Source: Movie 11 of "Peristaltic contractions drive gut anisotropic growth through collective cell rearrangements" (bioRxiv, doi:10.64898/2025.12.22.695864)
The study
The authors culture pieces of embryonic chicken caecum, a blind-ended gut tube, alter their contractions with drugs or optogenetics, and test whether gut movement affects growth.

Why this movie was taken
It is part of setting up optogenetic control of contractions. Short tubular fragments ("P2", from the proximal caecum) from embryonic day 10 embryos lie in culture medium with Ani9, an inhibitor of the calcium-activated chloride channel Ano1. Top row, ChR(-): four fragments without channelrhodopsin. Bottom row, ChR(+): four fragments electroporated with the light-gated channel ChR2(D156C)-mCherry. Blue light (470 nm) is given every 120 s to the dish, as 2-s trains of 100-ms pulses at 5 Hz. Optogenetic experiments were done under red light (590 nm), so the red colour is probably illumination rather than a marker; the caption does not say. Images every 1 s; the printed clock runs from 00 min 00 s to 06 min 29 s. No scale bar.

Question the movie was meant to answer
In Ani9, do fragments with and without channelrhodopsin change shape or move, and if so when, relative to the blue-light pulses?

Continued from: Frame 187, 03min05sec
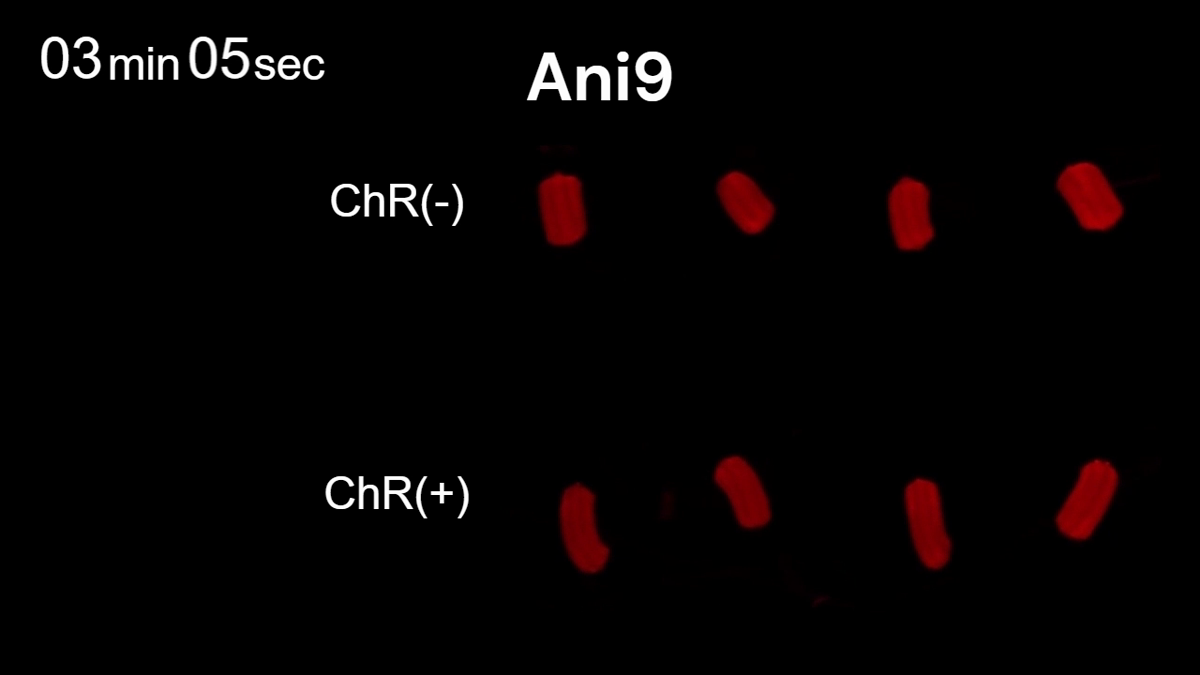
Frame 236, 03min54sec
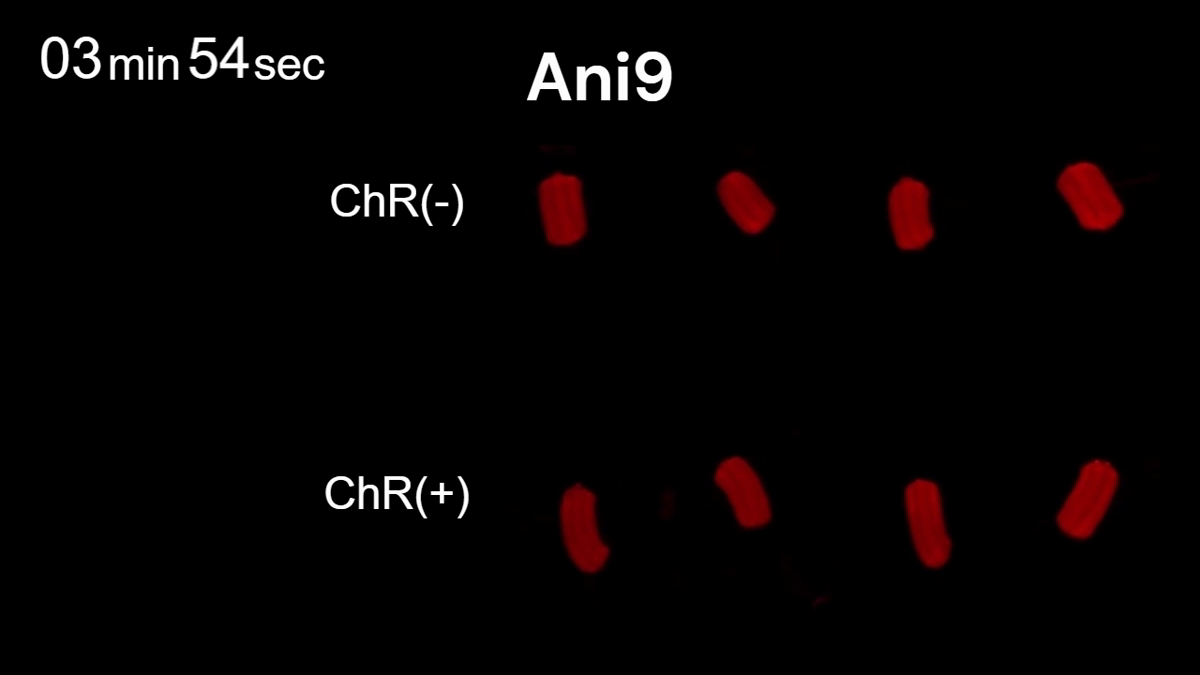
The ChR(+) tubes complete most of the slow tail of their second recoil: over these 49 s they shorten by another 1.4-2.1% and widen by about 1-2%, ending within about 1% of their starting length, while the ChR(-) tubes keep their outline to within about 0.3%. The change is small but has the same direction and size in all four ChR(+) tubes, and it repeats what they did at this stage after the first squeeze, so it reflects the wall still relaxing and not a new movement.

The ChR(+) muscle has now gone through two long gaps between trains with no visible contraction of its own. Two rounds of depolarisation and calcium entry have therefore not restarted a rhythm that Ani9 has presumably silenced: the tissue seems to follow the light rather than being re-primed by it. It also shows no build-up of lasting tone, since each squeeze is almost fully reversed before the next. Small electrical or calcium events below the threshold for movement could still occur unseen.

The third train is due at about 251 s, and both groups are approaching it from a nearly steady baseline.

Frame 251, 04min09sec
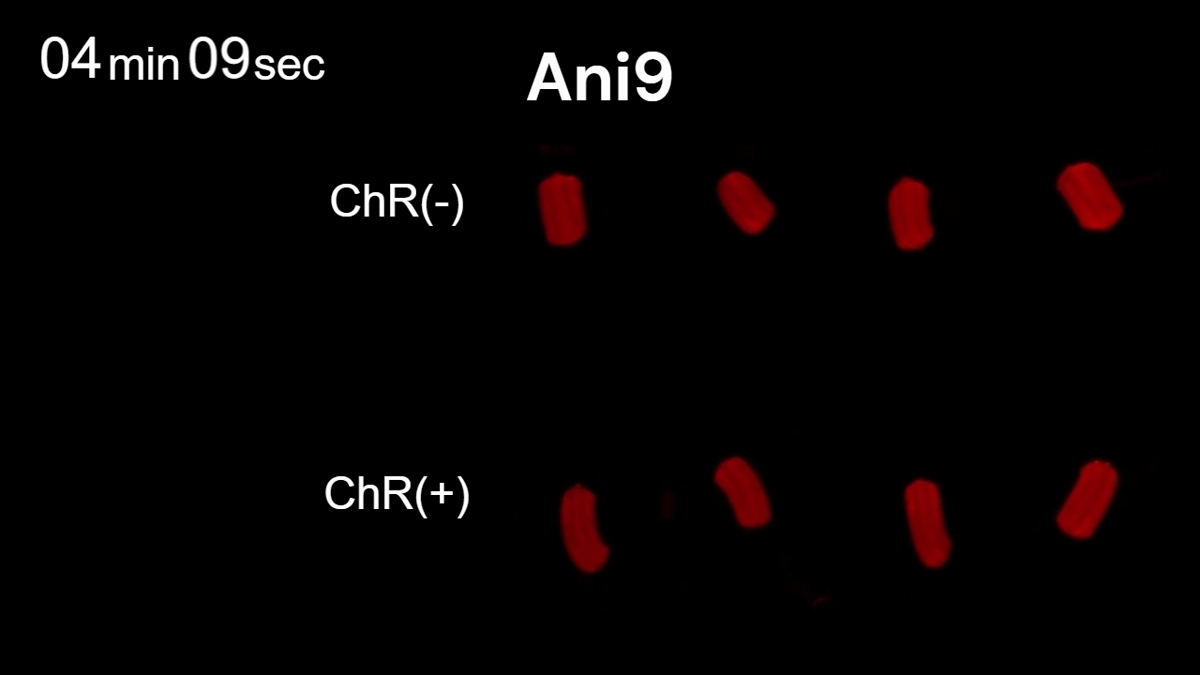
The muscle of all eight fragments stays quiet for another 15 s. The ChR(+) tubes lose at most the last few tenths of a percent of their length, a change hardly larger than the variation in the ChR(-) tubes, so the slow recoil from the second squeeze is running out and the wall sits within about 0.3% of its starting length. Active force is probably absent or steady.

The ChR(+) muscle has not contracted since the second squeeze, almost two minutes ago, and the ChR(-) muscle has shown no clear contraction in just over four minutes. That longer silence fits continued Ano1 block, since drug-free fragments in this study's Movie 10 contract several times in such a period.

No light label is showing, and the third train is due in about 2 s. The ChR(+) muscle is therefore not contracting in anticipation, and any squeeze that follows can again be timed from the light.

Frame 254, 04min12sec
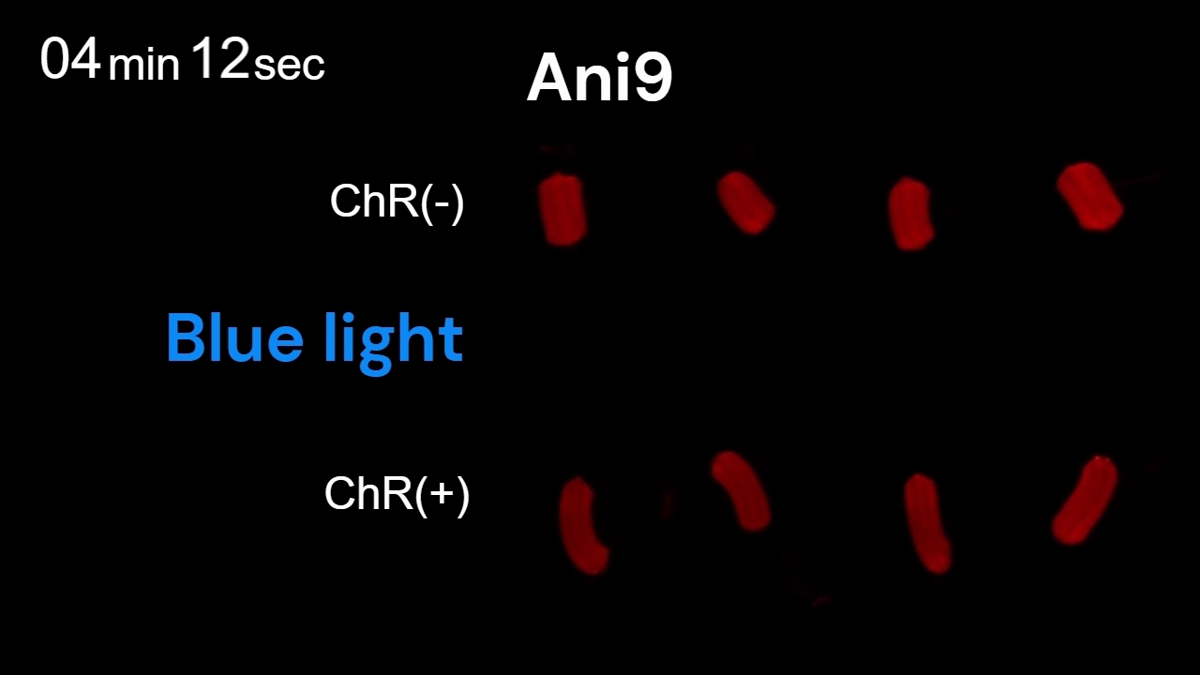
The circular muscle of all four ChR(+) tubes contracts for a third time: the tubes are at rest through 251 s, then clearly slimmer and longer by 252 s, with more bend in the two leftmost. The ChR(-) tubes do not change. All four ChR(+) fragments again move together after nearly two minutes of recovery, which supports repeated channel-driven depolarisation, calcium entry and myosin activation, with Ano1 presumably still blocked.

This time the squeeze is already visible in the first frame that carries the light label, one second later than the 120-s schedule predicts. Muscle that responds in under a second is possible, but a label placed slightly late or a pulse starting between frames explains it more simply, since the previous two squeezes lagged the label by about 2 s. My earlier 2-s delay should therefore be read as approximate, not as a precise coupling time. Whether this squeeze has reached full strength is not yet clear.

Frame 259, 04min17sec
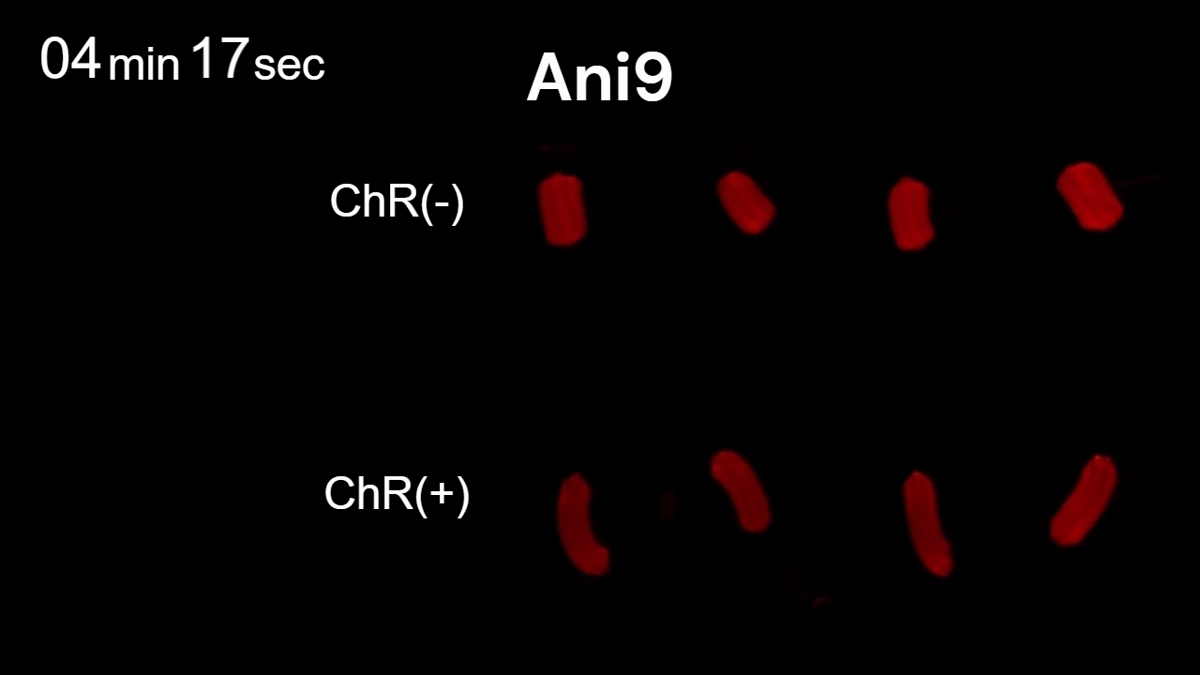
The circular muscle of the four ChR(+) tubes completes its third squeeze and then starts to let go. The tubes had reached about two thirds of their final extension at 252 s and gain the remaining third by 254 s, when they are about 17-23% longer and 10-14% narrower than at rest, matching the first two squeezes; the ChR(-) tubes stay unchanged. Force was therefore still building against the stretched epithelium and mesenchyme for about 2 s after movement became visible.

The plateau is short and differs between tubes. By 257 s the leftmost tube still holds almost fully, the third has barely eased, and the second and rightmost have already lost roughly a fifth and a seventh of their extension. All four had the same light, so the difference probably lies in the tissue: how much channel it carries, how fast its muscle clears calcium, or how stiffly the wall pulls back. If the train lasted only its stated 2 s, the muscle is outlasting the light, through slow D156C closing, calcium still to be cleared or myosin still phosphorylated. The light label stays up for about 5 s, longer than the train, so its disappearance at 257 s does not mark when channel opening stopped.

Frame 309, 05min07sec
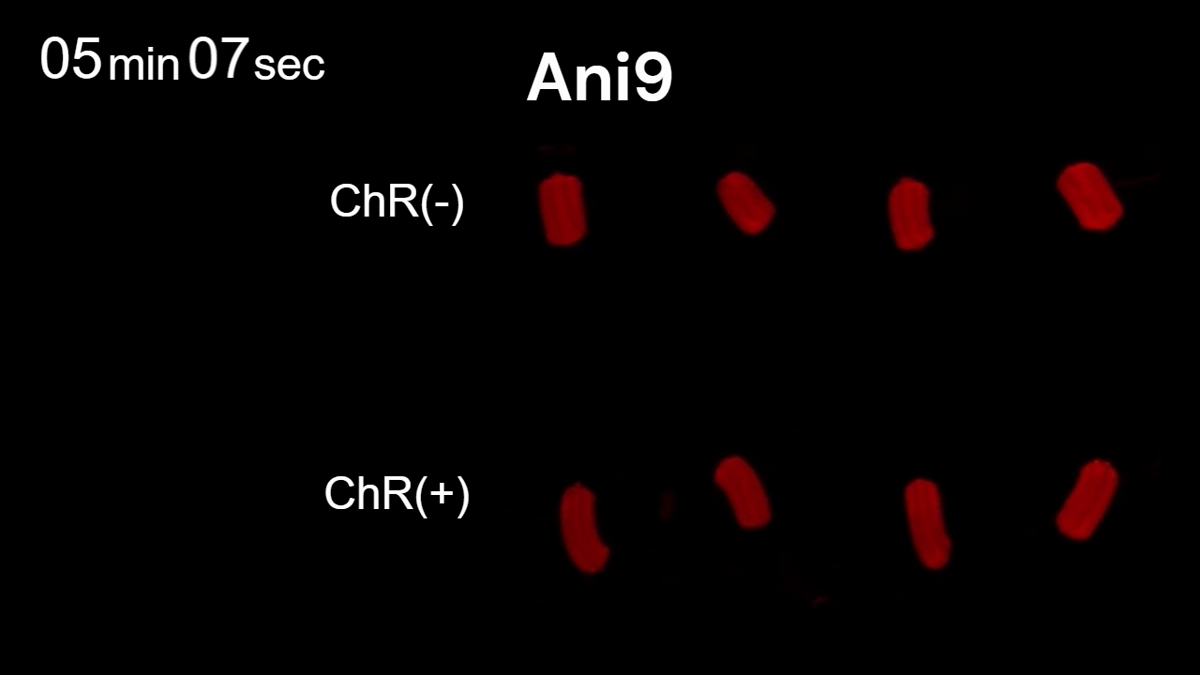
The circular muscle of all four ChR(+) tubes lets go of its third squeeze, and the tubes shorten, widen and lose most of their added bend. About half of the extension is gone by 265 s and 70% by 274 s; nearly a quarter remains at 282 s, and the tubes are still a little over 2% longer than at rest at 307 s. This repeats the course of the first two relaxations: fast at first, then a long tail, as expected if active force fades while the stretched epithelium and mesenchyme recoil viscoelastically. Each tube also keeps its own pace, with half-release in about 7 s for the second tube and 15 s for the leftmost.

Three nearly identical cycles suggest that calcium clearance and myosin dephosphorylation keep pace with this stimulus. If calcium were accumulating between trains, relaxation should slow from cycle to cycle, and it does not.

The ChR(-) tubes remain still and no ChR(+) tube contracts again, so the evoked squeeze still does not set off a self-sustaining rhythm, consistent with Ano1 block. Each train therefore probably imposes a brief strain that fades over the following minute or more, which would let the authors set how often the tissue is deformed.

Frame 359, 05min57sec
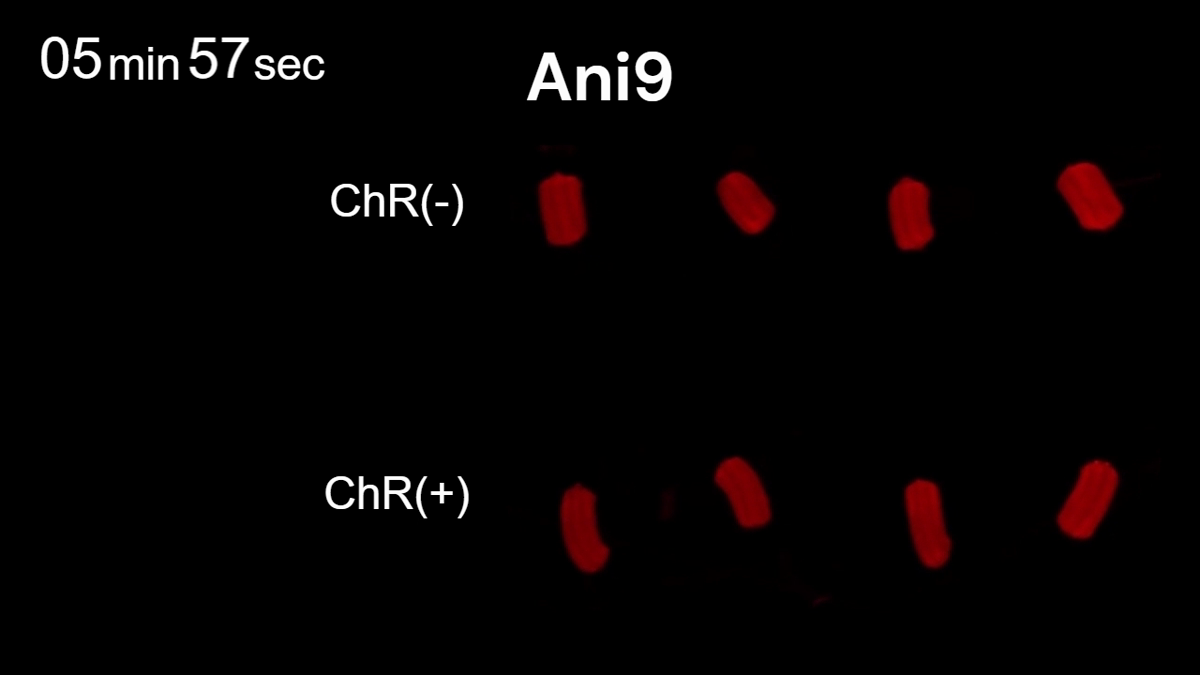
The ChR(+) tubes finish the slow recoil from their third squeeze, shortening by a further 1.6-2.0% and widening by about 1% over these 50 s, while the ChR(-) tubes stay within about 0.2% of their length. They end within about 0.6% of their starting length, so even after three rounds the wall keeps almost no residual stretch and shows no creeping tone.

This is the third long gap without a visible contraction, which again fits Ano1 block silencing the intrinsic rhythm while leaving the contractile machinery usable. Enteric neurons are probably not supplying a substitute drive either: early chick gut motility at embryonic days 7 and 9 persists in tetrodotoxin (PMC5319669), and neural control appears later. Twitches that are weak or over within a few seconds could still be missed.

If the schedule holds, the fourth train is due at about 371 s, and both groups approach it from a nearly steady baseline.

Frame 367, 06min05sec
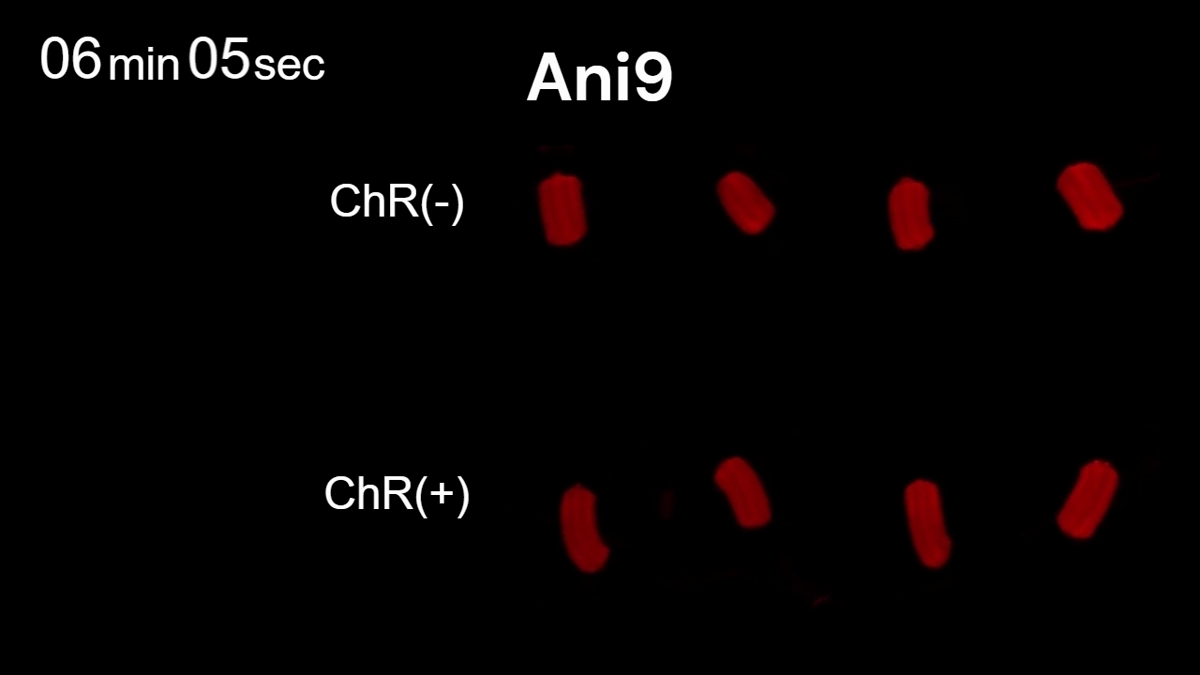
The muscle of all eight fragments stays at rest for these 8 s: the ChR(-) and ChR(+) tubes show no contraction, and no light label is showing. The ChR(+) tubes lose at most the last few tenths of a percent of stretch from the third squeeze and are back at their starting length, so the wall is probably bearing no active force, or only a small steady tone.

This short stretch adds little to the case that Ani9 is silencing the intrinsic rhythm, but it carries the quiet baseline to about 6 s before the fourth train is due. It also shows that the ChR(+) muscle is not contracting early, as might happen if the earlier squeezes had entrained a slow rhythm of its own that ran slightly faster than the light.

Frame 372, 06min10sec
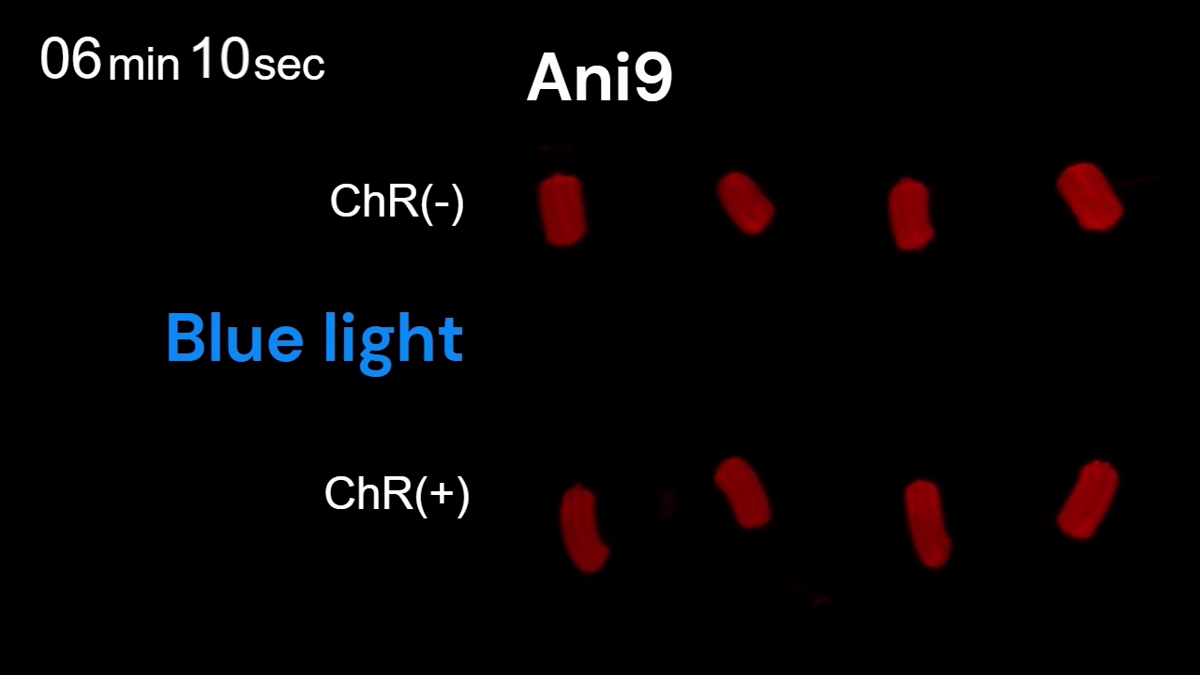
The muscle of all eight fragments is still at rest as the fourth blue-light label appears at 370 s, and no ChR(+) or ChR(-) tube has changed length, girth or bend since 365 s. The ChR(+) muscle has therefore gone from its third recoil to this stimulus without a visible contraction of its own, as before the earlier trains. If light has just reached the channels, cation entry may already be depolarising the cells that carry them, with calcium entry and myosin force yet to deform the wall.

The label comes 118 s after the third, whereas the third came 121 s after the second, so label onset is probably good only to a second or two. The squeezes themselves became visible at 13, 133 and 252 s, close to a 120-s rhythm. If the ChR(+) muscle keeps following that rhythm, it should narrow at about 371-372 s; a clearly weaker squeeze would be the first sign of fatigue or channel desensitisation.

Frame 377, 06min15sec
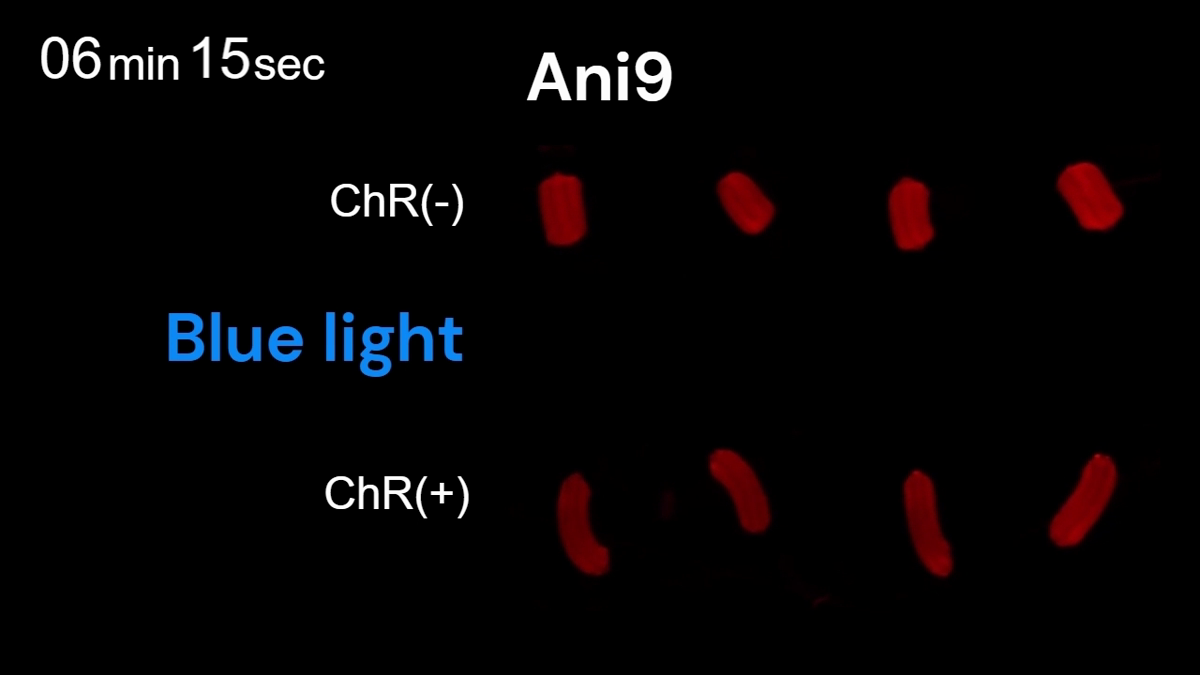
The circular muscle of all four ChR(+) tubes contracts a fourth time. The tubes look almost unchanged at 372 s, are clearly slimmer and longer at 373 s, gain roughly the last quarter of their extension by 374-375 s and are at full stretch at 375 s, while the ChR(-) tubes keep their shape. All four again bend more as they extend, each by about as much as before, so the uneven force or stiffness behind the bend is probably a stable property of each wall.

Each tube reaches the same length as in its earlier squeezes, about 18-23% beyond rest, so the channels, calcium entry and myosin probably still recover within two minutes, and neither fatigue nor desensitisation is apparent after four rounds. With Ano1 presumably blocked, the muscle remains drivable downstream of the pacemaker step.

The squeeze came slightly later than my 371-372 s estimate, but onsets at 13, 133, 252 and 373 s keep the 120-s rhythm. The label-to-movement lag has varied from about 0 to 3 s, which more likely reflects imprecise labelling than changing muscle coupling.

